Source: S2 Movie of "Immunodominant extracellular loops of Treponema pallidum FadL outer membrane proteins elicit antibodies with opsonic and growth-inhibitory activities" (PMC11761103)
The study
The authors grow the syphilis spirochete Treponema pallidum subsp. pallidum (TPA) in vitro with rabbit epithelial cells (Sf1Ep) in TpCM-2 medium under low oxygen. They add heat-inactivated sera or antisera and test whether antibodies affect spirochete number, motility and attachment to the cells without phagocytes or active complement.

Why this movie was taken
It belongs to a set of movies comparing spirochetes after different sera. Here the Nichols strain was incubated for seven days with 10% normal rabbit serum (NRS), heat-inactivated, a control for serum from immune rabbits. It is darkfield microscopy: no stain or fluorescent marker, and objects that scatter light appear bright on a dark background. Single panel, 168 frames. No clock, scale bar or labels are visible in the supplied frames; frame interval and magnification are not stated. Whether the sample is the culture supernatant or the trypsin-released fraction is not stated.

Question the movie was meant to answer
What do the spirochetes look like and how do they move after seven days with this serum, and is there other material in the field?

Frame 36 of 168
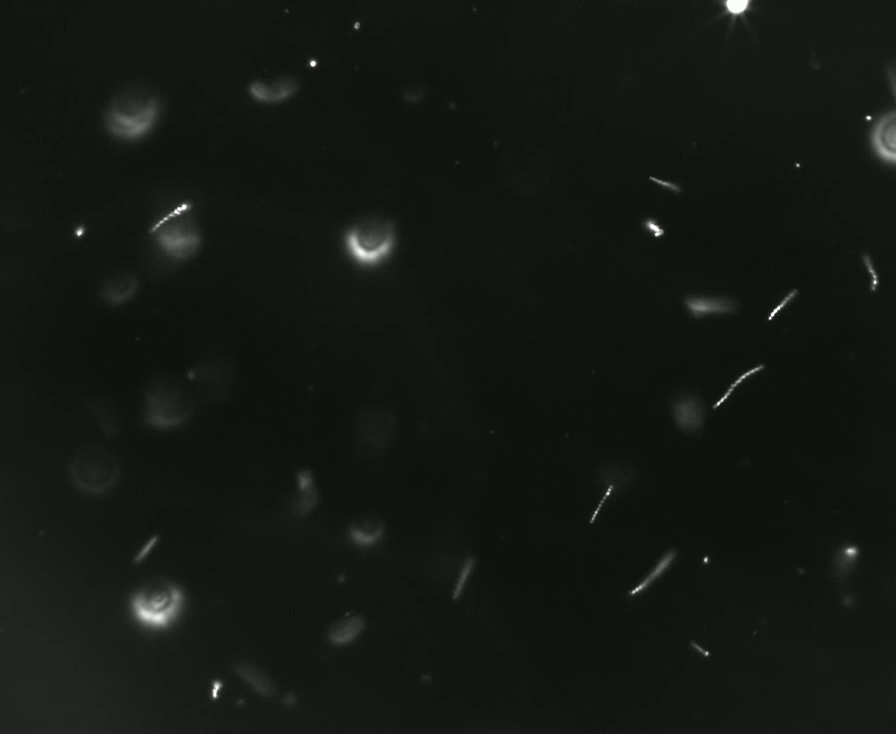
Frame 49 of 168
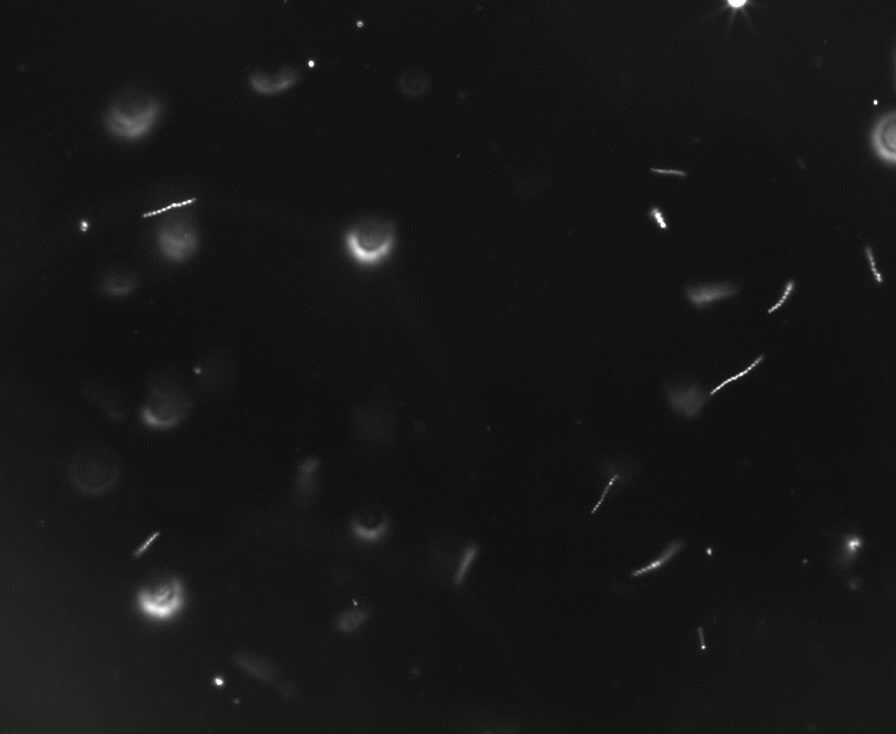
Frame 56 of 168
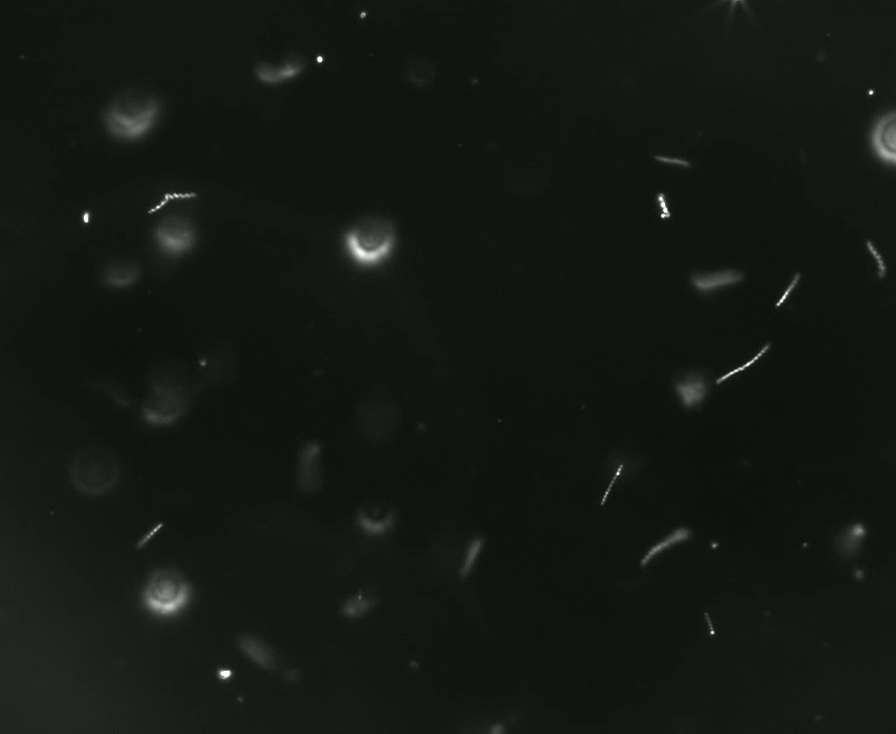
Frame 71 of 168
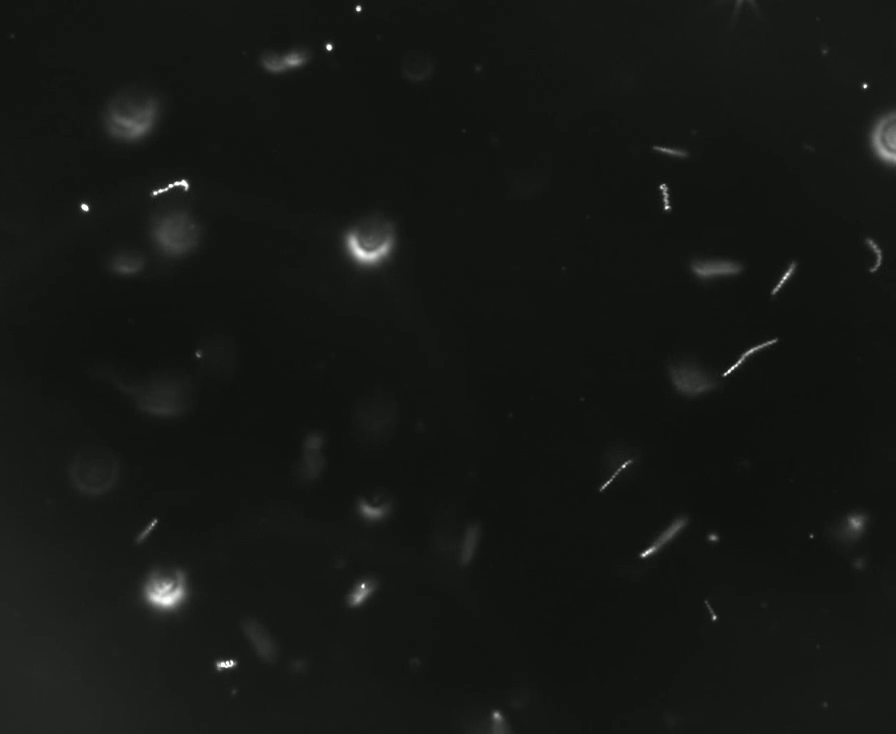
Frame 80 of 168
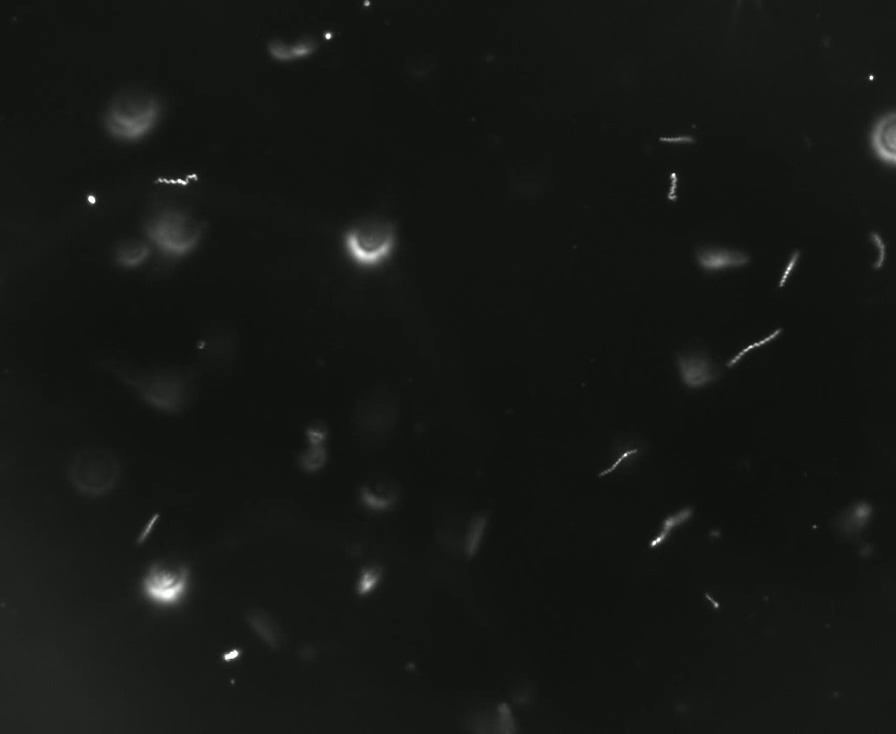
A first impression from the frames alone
Single cells switch reversibly between a fine, long, fast-flipping form and a shorter, coarser, hooked or slowly rolling form. Seen, using the frame-by-frame notes: the long cell flips its bend every few frames until about 76. At about 78-140 its turns look coarser and can mostly be followed between frames, while its visible length falls. It then returns to fine turns and brisk flips. The formerly knotted cell is hooked and coarse early, straight and fine near 49, hooked and zigzag at about 60-110, then long and flipping at about 127-168. The two cells change at different times, so focus or flow affecting the whole field is a poor explanation. Inference: the relative rotation of the filament sets at the two poles may change, altering both body shape and rolling. The background does not mention such states.

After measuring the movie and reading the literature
Some syphilis spirochetes reversibly loosen their coils
In this movie two syphilis bacteria clearly switched, within seconds or minutes of unknown true length, between a long, tightly coiled form and a shorter, wider-coiled form with fewer turns, and back again, while at least one neighbour stayed unchanged.

The cause could not be tested: the movie has no depth information or known frame rate, so neither 3D shape nor rotation sense of the flagella can be read. What can be tested is whether body shape really switches. In 2 of 6 cells tracked through this control-serum movie, it does; one more does so weakly, one stays steady and two cannot be judged.

Treponema pallidum swims by turning flagella inside its envelope, so shape and motion are coupled. I tracked the two named cells in every frame, straightened them and measured coil period, amplitude and length. The long cell keeps a period of 5.3-5.7 px, length near 66 px and about 12 turns until about frame 80. From 89 to 136 its period is 6.1-6.7 px, amplitude doubles, length is 58-62 px and turns number 9-10. By 145 all return. The knotted cell goes coarse, fine (41-56), coarse and hooked (57-104), then fine, on its own schedule.

Tilting a rigid helix would shorten period and length together. In the long cell period lengthens while the cell shortens (Spearman -0.77), and a neighbour stays fine throughout. So this helix loosens.

Several measurements are weaker. The knotted cell's coarse period is noisy (5.9-9.85 px), and its hook leaves the image plane. Bead and lateral periods disagree in some windows of the long cell, and blur removes the bead peak in others. Traced path length falls in both cells, so constant contour is not shown. Slower motion when coarse holds in one cell of two, and aliasing is possible.

The switch recurs in 2 of 5 other movies: two of three inspected cells with anti-Tpp17, and one with anti-TP0751 beside a bright particle. Cells were chosen partly for their length changes, so no frequency follows. The one usable cell in immune serum shows no reversible switch, but is a weak control. Two mouse-serum movies could not be judged. Since it appears with inert sera, a serum effect is unlikely.

Motor coordination is a plausible cause: same-direction rotation at both ends is said to twist the body. Snagging on debris remains open.

In what I read, the source paper reports growth, attachment and motility loss only. The nearest opened paper describes Leptospira ends switching shape with a fixed body helix; what remains new is the measured body-helix change in T. pallidum. Ageing T. pallidum turns wavy. Older darkfield work, unreachable here, may describe spring-like coils. I rate this a real, small-sample new case of a known kind.

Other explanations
1. Tilt or depth bending of a constant helix. For: blurred ends, hooks, falling traced path. Against: bead period lengthens while the long cell shortens. As full cause: about 5% for the long cell, 15% for the knotted cell; as contributor: likely.
2. Focus revealing a zigzag always present. For: amplitude depends on focus, and blur removes the bead peak in some windows. Against: width near constant in the long cell (1.51-1.69 px), steady neighbour, cells out of phase. About 4%.
3. Passive winding when one end catches on debris or a surface while the motors keep turning. For: knotted cell starts over a blurred round body; a blurred round body lies beside the long cell; the S4 coarse episode is beside a bright particle. Against: no contact seen in focus for the long cell. Not tested; about 30%, compatible with motor involvement.
4. Failing health or energy after removal from low oxygen. For: ageing T. pallidum becomes wavy and slow (PMC12413778). Against: both cells recover. About 12% as contributor.
5. Serum effect. Against: NRS is the control, and it also occurs in S3 and S4. Under 5%.
6. Aliasing, for the slow-motion part only: not excluded.

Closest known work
NEAREST: PMC7225975 (opened by keyword), review. Leptospira ends change reversibly between spiral and hook with flagellar rotation; symmetric forms pause swimming; same-direction rotation at both ends twists the body. Same: reversible, motion-linked shape states. Differs: it says the Leptospira body helix keeps its parameters and only the ends change. Left as new: a measured, reversible change of body-helix period and turn number in individual T. pallidum.
PMC12413778 (opened by keyword): live T. pallidum goes from vigorous irregular spirals to wavy, flattened, slow forms over hours. Same organism; no reversal or measurement in the passages seen.
PMC7065911 (opened by keyword): Leptospira filament structure, spiral or hook ends by motor direction.
PMC13720188 (opened by keyword): T. pallidum crawling, reversal and self-entanglement; no helix measurement in passages seen.
Not opened, abstract openings only: PMC9198570, PMC6338379.
Recalled, not tested: older darkfield descriptions of spring-like coil expansion and compression in T. pallidum, Cox 1972, and Charon group work on treponemes. These could already contain it.

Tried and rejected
Tilt alone rejected for the long cell by opposite movement of period and length. Field-wide focus or flow rejected by a steady neighbour. My earlier inference of constant contour (about 69 vs 68 px in the long cell) is withdrawn as support: the same arithmetic for the knotted cell gives roughly 57 px fine and 47-51 px coarse, and traced paths fall in both. Counting bend sign flips was uninformative (1-5 per 12 frames in the long cell). First all-movie run returned nothing, redone in checks. Bead period pinned at search limits in most S7/S9 tracks, so no negative is claimed. S3 cell (780,673) rejected as out of focus. In S1, one of three tracks was usable; it also had unreadable windows (pinned at 4.0 or 9.4) and an early drift (length 40 to 46-50, amplitude 0.53 to 0.4, period 5.8 to 5.3-5.6), so it is a weak negative control.

